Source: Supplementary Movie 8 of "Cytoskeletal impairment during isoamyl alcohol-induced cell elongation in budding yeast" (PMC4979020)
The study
The authors treat haploid Saccharomyces cerevisiae with isoamyl alcohol (IAA), a fusel alcohol known to induce filamentous growth, and examine the amounts and positions of tubulin, actin and proteins that bind them, comparing treated with untreated cells.

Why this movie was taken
It belongs to a set of paired recordings, with and without IAA, of GFP-tagged proteins in single living cells. This one shows strain EY0986/GFP-Bim1; Bim1 is a microtubule-binding protein that forms a complex with Kar9. The supplement's legend lists this movie as the one without IAA, but the main text cites a neighbouring movie in a way that conflicts with that legend, so the treatment is unsure; the treated partner was on agar with 1% IAA. Cells were grown in liquid YPD for 16 h with or without 0.5% IAA, then filmed on YPD agar. Single greyscale panel; the bright signal is GFP-Bim1 fluorescence. One image every 2 min; the printed clock runs from 0 to 122 min. No scale is given for the movie.

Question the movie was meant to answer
Where is Bim1 in the cell over time, and does its position change?

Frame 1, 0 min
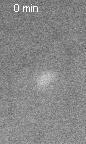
Bim1 is budding yeast's EB1 protein, which rides the growing plus ends of microtubules. Yeast microtubules all grow from spindle pole bodies set in the nuclear envelope: those inside the nucleus build the spindle, and those in the cytoplasm probe the cortex. On cytoplasmic plus ends, Bim1 binds Kar9, which recruits the myosin Myo2; in other work, Myo2 then walks the microtubule tip along actin cables toward the bud, pulling the nucleus to the neck and aligning the spindle before division. Bim1 also binds spindle microtubules, including the overlapping midzone. GFP-Bim1 therefore reports where microtubules and their tips gather, and the movie asks whether that place shifts over two hours. Isoamyl alcohol, which drives filamentous growth, could disturb this system, but whether this cell received it is uncertain.

At the start, the cell holds its detectable Bim1 in a single hazy, slightly elongated patch, with no separate cortical dots or second focus above the noise. That is what a pool at the nucleus would look like, probably on a short spindle or clustered microtubules near the pole bodies, though an out-of-focus bundle would look similar. Since neither cell outline nor bud is visible, the cell-cycle stage and the patch's position relative to the neck remain open.

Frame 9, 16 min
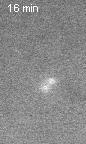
By 16 min the cell shows Bim1 at two compact sites joined by a weaker bridge. Before that it had one hazy patch that shifted by about one and a half times the later spacing of the foci between 0 and 4 min (the 2-min image is blank), all but vanished at 12 min and was back at 14 min. At 12 min the peak fell to about a third, but roughly two-thirds of the light remained, spread widely, so the structure probably left the focal plane rather than losing its Bim1.

Two foci fit a short bipolar spindle: microtubules from two spindle pole bodies form two groups, with Bim1 on each half. In other work Bim1 also binds the Dam1 complex at kinetochores (PMC8441410), so the foci may mark kinetochore microtubules. Alternatively, one focus is the nuclear pool and the other the plus end of a cytoplasmic microtubule; without a pole marker, this image cannot tell them apart.

The change takes one two-minute step and both foci sharpen together, so two groups may already have been hidden in the haze. This is not proof that the poles have just separated. If it is a spindle, the two foci should persist and later move apart.

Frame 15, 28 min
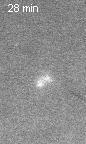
The cell keeps its Bim1 on one short, two-ended bar for these 12 minutes, which strengthens the reading of a short bipolar spindle held before anaphase. The foci blur together at times but keep about the same spacing. That is roughly one-sixth of a neighbouring cell's width, or near 0.9 µm if that cell is about 5 µm across, which fits the early yeast spindle, a bar under 1.2 µm in other work (PMC2577889). A cytoplasmic plus end would be expected to grow and shrink within a minute or two, so that alternative is now weaker, though two-minute sampling cannot exclude it.

At 22 min the bar swings by roughly 35–40° and shifts by nearly one focus spacing, then is back near its former place and axis by 24 min. The faint glow of this cell's body and its neighbours stays put, so this is not a slip of the stage or of the whole cell. Cytoplasmic microtubules pulling or pushing on the pole bodies could move a spindle this way, probably through Kar9–Myo2 or dynein. The foci have not moved lastingly apart, so there is no sign of anaphase elongation, and Bim1 stays in the same region.

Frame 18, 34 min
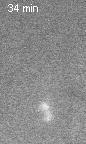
The cell's two Bim1 foci now travel together, as expected if they belong to one short spindle inside a nucleus that is being pulled through the cell. The pair stays in place at 30 min, then swings by roughly 70° and shifts by about one focus spacing by 32 min. By 34 min it has jumped another three spacings, about half a neighbouring cell's width, now pointing roughly along its path. In other yeast work, dynein at the cortex pulls a short spindle in rapid translations and rotations near the bud neck, some of them followed by retractions (PMC3983083). Turning and then travelling fits such pulling on one pole, probably by dynein given the distance.

The faint glow of the cell's own body and of its neighbours does not move with the foci, so a slip of the stage or the cell does not explain the jump. The pair leaves one edge of the rounded body, beside a smaller, fainter lobe that may be a bud, for the middle of that body. Bim1 has therefore probably changed place within the cell; only rolling in place remains as a less likely rival. The foci are about a fifth farther apart, and both are dimmer, probably from a focus change, so anaphase elongation is not established.

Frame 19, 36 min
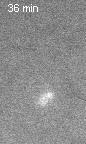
The cell turns its Bim1 pair and moves it back, so the displacement at 34 min was not the start of steady, one-way travel. Within two minutes both foci retrace about half of the earlier jump, while their axis swings by roughly 60–70°. In other yeast work, dynein pulling on cytoplasmic microtubules makes a short pre-anaphase spindle move back and forth near the bud neck, most strongly when Kar9 is missing (PMC5584168); a shifting balance of pulls is a plausible guess here. The faint glow of the cell body and its neighbours again stays still, so the return takes place within the cell, unless the cell rolled in place.

The foci are brighter again and about a fifth closer than at 34 min. The small extra separation has not lasted, which argues against anaphase having begun then and suits a spindle still held short.

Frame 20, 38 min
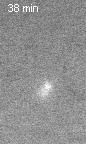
The cell again moves its Bim1 pair as one unit, with no sign of spindle elongation. In two minutes both foci shift together by about one focus spacing, continuing the return begun at 36 min, while the axis turns by only 15–20°, much less than in the previous step. They are no farther apart and have partly merged, so if this is a spindle, it is still short and pre-anaphase. The shift runs obliquely, about as much along the pair's axis as across it, so neither a simple pull from one pole nor a purely sideways pull is singled out. The cell's faint body and its neighbours stay still meanwhile, so drift of the cell or stage does not explain it; forces on cytoplasmic microtubules are the likelier cause.

One focus stays compact and brighter, while its partner is broader and dimmer, as was already hinted at 36 min. The bar is probably tilted in depth; unequal Bim1 loading at the two ends is another possibility, since Kar9, its partner, favours one pole in other yeast work.

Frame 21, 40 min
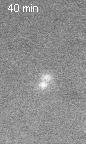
The cell completes the return of its Bim1 pair: three steps in the same direction since 34 min, the last about one focus spacing, bring it back close to where it sat at 28–30 min. If this is a short spindle, the cell has carried it away and brought it home within ten minutes. The last shift runs more along the bar's axis than across it, so a pull on cytoplasmic microtubules from the leading pole could do this. The surrounding cells and the cell's own faint body stay in place, so a slip of the cell or stage does not account for the return. Bim1 thus seems to have a preferred place in the cell, at the edge of the rounded body beside the fainter lobe, perhaps next to a bud neck.

The brightness of the ends has reversed: the end that was broad and dim at 38 min is now compact and brighter, while its partner has become more diffuse. The simplest reading is that the bar has rocked in depth, which weakens the earlier suggestion of fixed unequal Bim1 loading, unless the bar flipped end for end unseen. Spacing is unchanged, so there is still no sign of anaphase.

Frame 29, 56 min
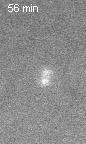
The cell still keeps its Bim1 on a short two-ended bar, now about 40 minutes after the two foci were first resolved, so a spindle held before anaphase remains the best reading. The foci blur into a broad haze from 44 to 52 min, dimmest at 48 and 50 min, then return by 54 min with nearly their earlier axis and spacing. The total light falls by no more than about a fifth while both ends spread, so the bar probably left focus rather than losing much Bim1. Spacing at 56 min is within the earlier flicker, so it does not show anaphase.

In other work, haploid yeast in rich medium often hold a short spindle for some tens of minutes, and metaphases of 45 min or longer, with tumbling spindles, were seen when Bim1 could not bind the Dam1 complex but not in wild type (PMC8441410). This wait may therefore be somewhat long. Imaging stress, a checkpoint delay, the GFP tag or isoamyl alcohol could each contribute.

The same end is brighter at 40 and 56 min, but at 54 min the two are about equal, so lasting unequal Bim1 loading is not shown. Bim1 stays within about one bar length of its 40-min place, showing no lasting relocation over this interval.

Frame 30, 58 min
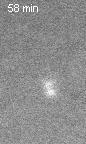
The cell shifts its Bim1 pair as one unit again, led by the compact, brighter end. In two minutes both foci move by somewhat more than the distance between them, while their axis turns by roughly 30°, ending nearly in line with the direction of travel. If this is a short spindle, that geometry suits a pull on cytoplasmic microtubules from the leading pole, probably by dynein at the cortex. The faint bodies of this cell and its neighbours stay in place, so a slip of the cell or stage does not explain the step. The pair moves toward the middle of the cell body, the same direction as the 34-min excursion but less than half as far. The same end has stayed brighter since 56 min, so unequal Bim1 loading remains possible, but so does a tilt.

The foci are no farther apart than at 56 min. The cell therefore still shows no anaphase elongation, and no separate Bim1 dot marks a microtubule tip reaching ahead of the pair.

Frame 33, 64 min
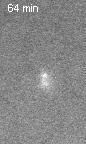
The cell pulls back from its 58-min step: by 60 min the Bim1 pair has moved about three-quarters of its focus spacing along its own axis, opposite to the previous move, with the other end now leading. It then stays close to that place through 64 min, rocking back and forth by roughly 20°. If this is a short spindle, such reversal suits cytoplasmic microtubules from its two poles pulling in turn, probably with dynein. The cell's body and its neighbours do not move with it, so the reversal is a second out-and-back movement within the cell, and Bim1 ends up near its usual place.

By 64 min the formerly brighter end has become the broader, more diffuse one, while its partner is compact. This second reversal weakens the idea of lasting unequal Bim1 loading or a steady tilt; rocking in depth explains it more simply. Spacing between the foci varies from image to image without a trend, so the cell still shows no anaphase elongation, nearly 50 minutes after the foci were first resolved.

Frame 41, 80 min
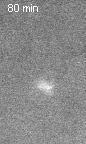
The cell turns its Bim1 bar to a new axis and holds it near there, while keeping the structure short. Between 66 and 68 min the axis swings by roughly 45°, stays oblique through 78 min, and turns somewhat further in the same direction by 80 min. If this is a spindle, cytoplasmic microtubules have probably pulled or pushed its poles round, perhaps through Kar9–Myo2 or dynein. Rolling of the cell in place would also turn it, and without a clearly visible neck we cannot say whether the new axis is better aligned for division.

The end that was compact at 64 min is the brighter at 70–74 min, with its partner reduced to a diffuse tail, but at 76 min two clear foci appear and the other end is at least as bright, as it is again at 80 min. Such exchange suits rocking in depth. The bar looks longer and dimmer at 78 min but compact again at 80 min, so this is not sustained anaphase elongation. From about 72 min this cell and its neighbours begin to slide slowly together across the view; relative to them the bar shifts by less than half a focus spacing, so Bim1 stays in place within the cell.

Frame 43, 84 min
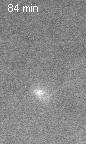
The cell still keeps its Bim1 on one short bar, so a spindle held before anaphase remains the best reading, now nearly 70 minutes after two foci were first resolved. Between 80 and 82 min the bar turns back by roughly 20°, undoing the extra rotation seen at 80 min, and then swings only slightly the other way by 84 min. If this is a spindle, forces on its cytoplasmic microtubules seem to rock it about the axis adopted since 68 min rather than turn it steadily. Much of its shift across the view is shared by the neighbouring cells, which continue to slide; relative to them the bar moves by less than a third of its focus spacing per step.

Bim1 is shared between both halves at 82 min; by 84 min one end is compact and bright, and its partner is only a diffuse tail. This is the end opposite the one brightest at 80 min, unless the bar flipped unseen. Such quick exchange again suits rocking in depth better than lasting unequal Bim1 loading. The fading of one end also makes true length hard to judge, but no second focus moves away, so the cell shows no anaphase elongation or distant Bim1 pool.

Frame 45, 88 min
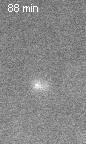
The cell swings its Bim1 bar back and forth while keeping it short. If this is a spindle, its cytoplasmic microtubules have probably tugged on it from changing directions. By 86 min the bar turns by roughly 35° and shifts by nearly one focus spacing, with the end that was compact at 84 min leading. By 88 min it rotates back by about 55°, past its earlier axis. In this second step the leading end hardly moves while its partner sweeps round it, as if one pole were held and the other pulled or pushed sideways. A simple slide of the cell or stage would not give that pivot, and the neighbouring cells only continue their slow drift; a cell rolling in place still could.

Bim1 looks even and dim along the bar at 86 min, then concentrates again at the same end as before, consistent with rocking in depth. The bar's slightly longer look at 86 min does not last, so the cell shows no anaphase elongation, and Bim1 stays in its neighbourhood.

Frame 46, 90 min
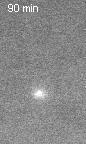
The cell gathers its visible Bim1 into one compact, brighter patch, most simply because a short spindle has tipped toward the viewing axis so that its two halves overlap. At 88 min Bim1 formed a bar with one bright end and a diffuse tail. By 90 min the tail is gone and the patch is rounder, with a peak about a quarter higher, yet its total light rises by only about 6%. The same Bim1 is therefore concentrated rather than much more being loaded, as expected if both halves are stacked and in focus. True shortening of the spindle could look similar; if it is only tilt, two ends should reappear.

The whole structure also shifts by about three-quarters of a focus spacing relative to the neighbouring cells, mostly across its former axis, leaving nothing behind. Cytoplasmic microtubules could be pulling it sideways while it tips, probably with dynein, but a cell rolling in place would give both changes at once. No second focus separates, so the cell shows no anaphase elongation.

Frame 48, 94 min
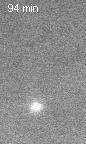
The cell restores a two-ended Bim1 bar at 92 min, with a compact bright end and a weaker partner at close to the earlier spacing. That supports the 90-min reading: a short spindle had tipped so that its halves overlapped, rather than truly shortening. By 94 min it gathers the signal again into one rounder, stronger patch, so the bar has probably tipped once more, with both halves in focus. The total light barely changes between 92 and 94 min, so the same Bim1 is packed more tightly and extra loading is not needed.

Relative to the neighbouring cells, which keep sliding slowly, the structure moves little by 92 min, then by about one focus spacing by 94 min, mostly across the axis seen at 92 min. Dynein pulling cytoplasmic microtubules sideways could carry and tip a spindle together, but a cell rolling in place could do the same. The cell leaves no Bim1 behind and shows no anaphase elongation; whether this larger shift lasts remains to be seen.

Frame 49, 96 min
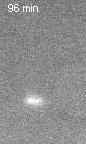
The cell spreads its Bim1 out again into a short bar lying across the view, with two poorly separated peaks of similar brightness, where at 94 min it had one compact, stronger patch. This is the second time a rounded patch has reopened into a bar within one two-minute step, which strengthens the reading that a short spindle tips until its halves overlap, then tips back. The total light is unchanged, so the lower peak means the same Bim1 spread over a longer profile rather than Bim1 lost from the microtubules.

The structure also shifts by slightly less than the spacing of its peaks, mostly across the new bar's axis, so the 94-min position was not held. The neighbouring cells do not make this move, so it is not a slip of the stage. Changing sideways pulls on cytoplasmic microtubules, probably by dynein, could move and tip a spindle together; a cell rolling in place remains a rival. The peaks stay close and joined, so the cell shows no anaphase elongation and no separate Bim1 pool.

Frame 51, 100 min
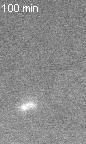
The cell now keeps its Bim1 bar lying across the view for three images in a row, so the repeated tipping of 90–94 min has paused while the structure stays short. The two peaks separate a little more clearly at 98 min, but their spacing is about the same at 100 min, so a spindle held before anaphase still fits, more than 80 minutes after the foci were first resolved.

The bar shifts by less than half a focus spacing by 98 min, then jumps by about one spacing relative to the neighbouring cells by 100 min and turns by roughly 15–20°. It travels obliquely to its own axis, with the end that becomes brighter leading. If this is a spindle, dynein pulling cytoplasmic microtubules from that pole could both drag and turn it. The neighbours make only their slow drift, so a slip of the stage does not explain the jump. Both ends move together and no Bim1 is left behind, so this is another step of the whole structure, not redistribution between separate pools.

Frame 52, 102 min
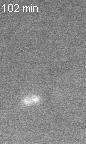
The cell reverses its 100-min step, so that jump was another swing of the whole Bim1 structure rather than the start of steady travel. Within two minutes both foci move together by about their own spacing relative to the neighbouring cells, now led by the opposite end, obliquely to the bar's axis and with hardly any turning. If this is a short spindle, cytoplasmic microtubules on opposite sides are probably pulling in turn, perhaps with dynein. The neighbours do not share this reversal, so a slip of the stage is not the cause.

Bim1 is now compact and brightest at the leading end, while the end that was brighter at 100 min has become broad and dim. This exchange again suits rocking in depth better than lasting unequal loading. The dip between the foci is clearer, but their spacing is essentially unchanged, so the cell shows no anaphase elongation and no separate Bim1 pool.

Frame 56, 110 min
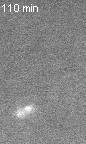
The cell first pivots its Bim1 bar nearly in place, then moves and turns it sharply in one step. From 102 to 108 min the axis rotates in one direction by roughly 55°, slowing in the last step, while the centre shifts by only about half the spacing of the foci across the view and less relative to the drifting neighbours. If this is a short spindle, opposed sideways forces on its two poles, through cytoplasmic microtubules, could turn it without dragging it away. Stage drift cannot explain such a pivot, but a cell rolling in place still could.

By 110 min the bar has moved by about its own spacing and turned by about 70°, or 110° the other way if the ends swapped unseen. A burst of dynein pulling is plausible; the neighbouring cells do not make this step.

The foci stand about an eighth farther apart at 108 and 110 min than just before, still within the range seen earlier in the movie. A tilt back into the viewing plane explains this as well as slight elongation, so the cell shows no clear anaphase; continued separation would change that reading.

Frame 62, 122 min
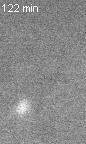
The cell ends the movie with its Bim1 still in one short structure, so a spindle held before anaphase remains the best reading, over 100 minutes after two foci were resolved. The extra spacing at 108 and 110 min did not grow: the bar is shorter by 114 min, rounds up at 118 min, reopens at 120 min and becomes a broad haze by 122 min. Tipping may contribute, but this last patch lacks the compact brightness of 90 and 94 min, so defocus is likely.

The whole structure shuttles between two nearby places, mostly in steps of about one focus spacing with a pause at 116 min, while the bar's axis turns by no more than about 30° per step. The neighbouring cells drift slowly and do not shuttle, so this is not movement of the stage. Opposed dynein pulls could drive it, with rolling of the cell in place as the rival; the rounding at 118 and 122 min, as the structure returns to the same side, would suit either.

Across two hours, Bim1 stays together without a detected separate cortical pool. Measured against its neighbours it ends less than one focus spacing from its usual place, so it moves about but does not lastingly relocate, and this movie alone cannot reveal an isoamyl alcohol effect.

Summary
In budding yeast, Bim1 binds microtubule plus ends and the spindle. On cytoplasmic microtubules it works with Kar9 to orient the spindle toward the bud, and dynein pulls in parallel (known from other work). Here the cell held its detectable Bim1 in one hazy patch until 14 min, nearly lost from view at 12 min, then in two joined foci from 16 min, best read as a short bipolar spindle. The pair made a large excursion, about three focus spacings by 34 min, and was back by 40 min; a smaller one followed at 58–60 min. It turned to a new axis at 66–68 min. It rounded up at 90 and 94 min and reopened at 92 and 96 min with little change in total light, as expected of a spindle tipping toward the viewing axis. It pivoted at 86–88 and 102–108 min. Slight extra spacing at 108–110 min did not grow, and a single hazy patch remained at 122 min. No anaphase elongation appeared. Neighbouring cells did not share these steps, so stage slip is not the cause. Opposed pulls on cytoplasmic microtubules are the likelier drive; rolling of the cell in place is the remaining rival.

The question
The movie answers this in large part. Bim1 stays in one compact structure, probably a short spindle in the nucleus. No separate pool was found, though a dot a third as bright as one focus should have shown. Its position does change, but reversibly. It leaves its usual place, at the edge of a faint rounded cell body beside a smaller lobe that may be a bud, and returns. The net shift of several focus spacings across the view, built up after about 72 min, is shared by the neighbouring cells and is drift; relative to them Bim1 ends within one spacing of its usual place. No pole marker confirms the spindle, and the bud neck is not clearly seen. Nor can this movie alone show an isoamyl alcohol effect.

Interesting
First, the cell keeps the structure short for over 100 minutes after two foci resolve, so it may be delayed before anaphase. In the paper's companion GFP-Bim1 movie, whose treatment label is equally unsure, a bar beside the bud neck lengthens across it at 48–52 min, so elongation can be seen with this marker. In other work, metaphases of 45 min or longer, with tumbling, followed loss of Bim1's binding to the Dam1 complex (PMC8441410). Confidence is high that it stays short, low on the cause. A spindle-pole marker, Pds1 levels, and mad2 mutants with and without isoamyl alcohol, at lower light doses, would test for a checkpoint, tag or imaging delay.

Second, the structure travels about half a cell's width and comes back within ten minutes, and turns repeatedly without elongating, which could mean cytoplasmic microtubules pull in turn without settling its place. I am confident of the movement relative to the neighbouring cells, not of the force. Pole and cell-outline markers imaged in depth every few seconds, in dyn1 and kar9 mutants, would separate pulling from cell rolling.

Third, Bim1 looks brighter and more compact at 94 min than at 0 min, but the light summed over a wide area is about the same. Focus and overlap of the two halves therefore explain it better than more Bim1 on the microtubules, and there is little sign of bleaching. Summed depth stacks, compared with labelled tubulin and a reference protein, would confirm this.

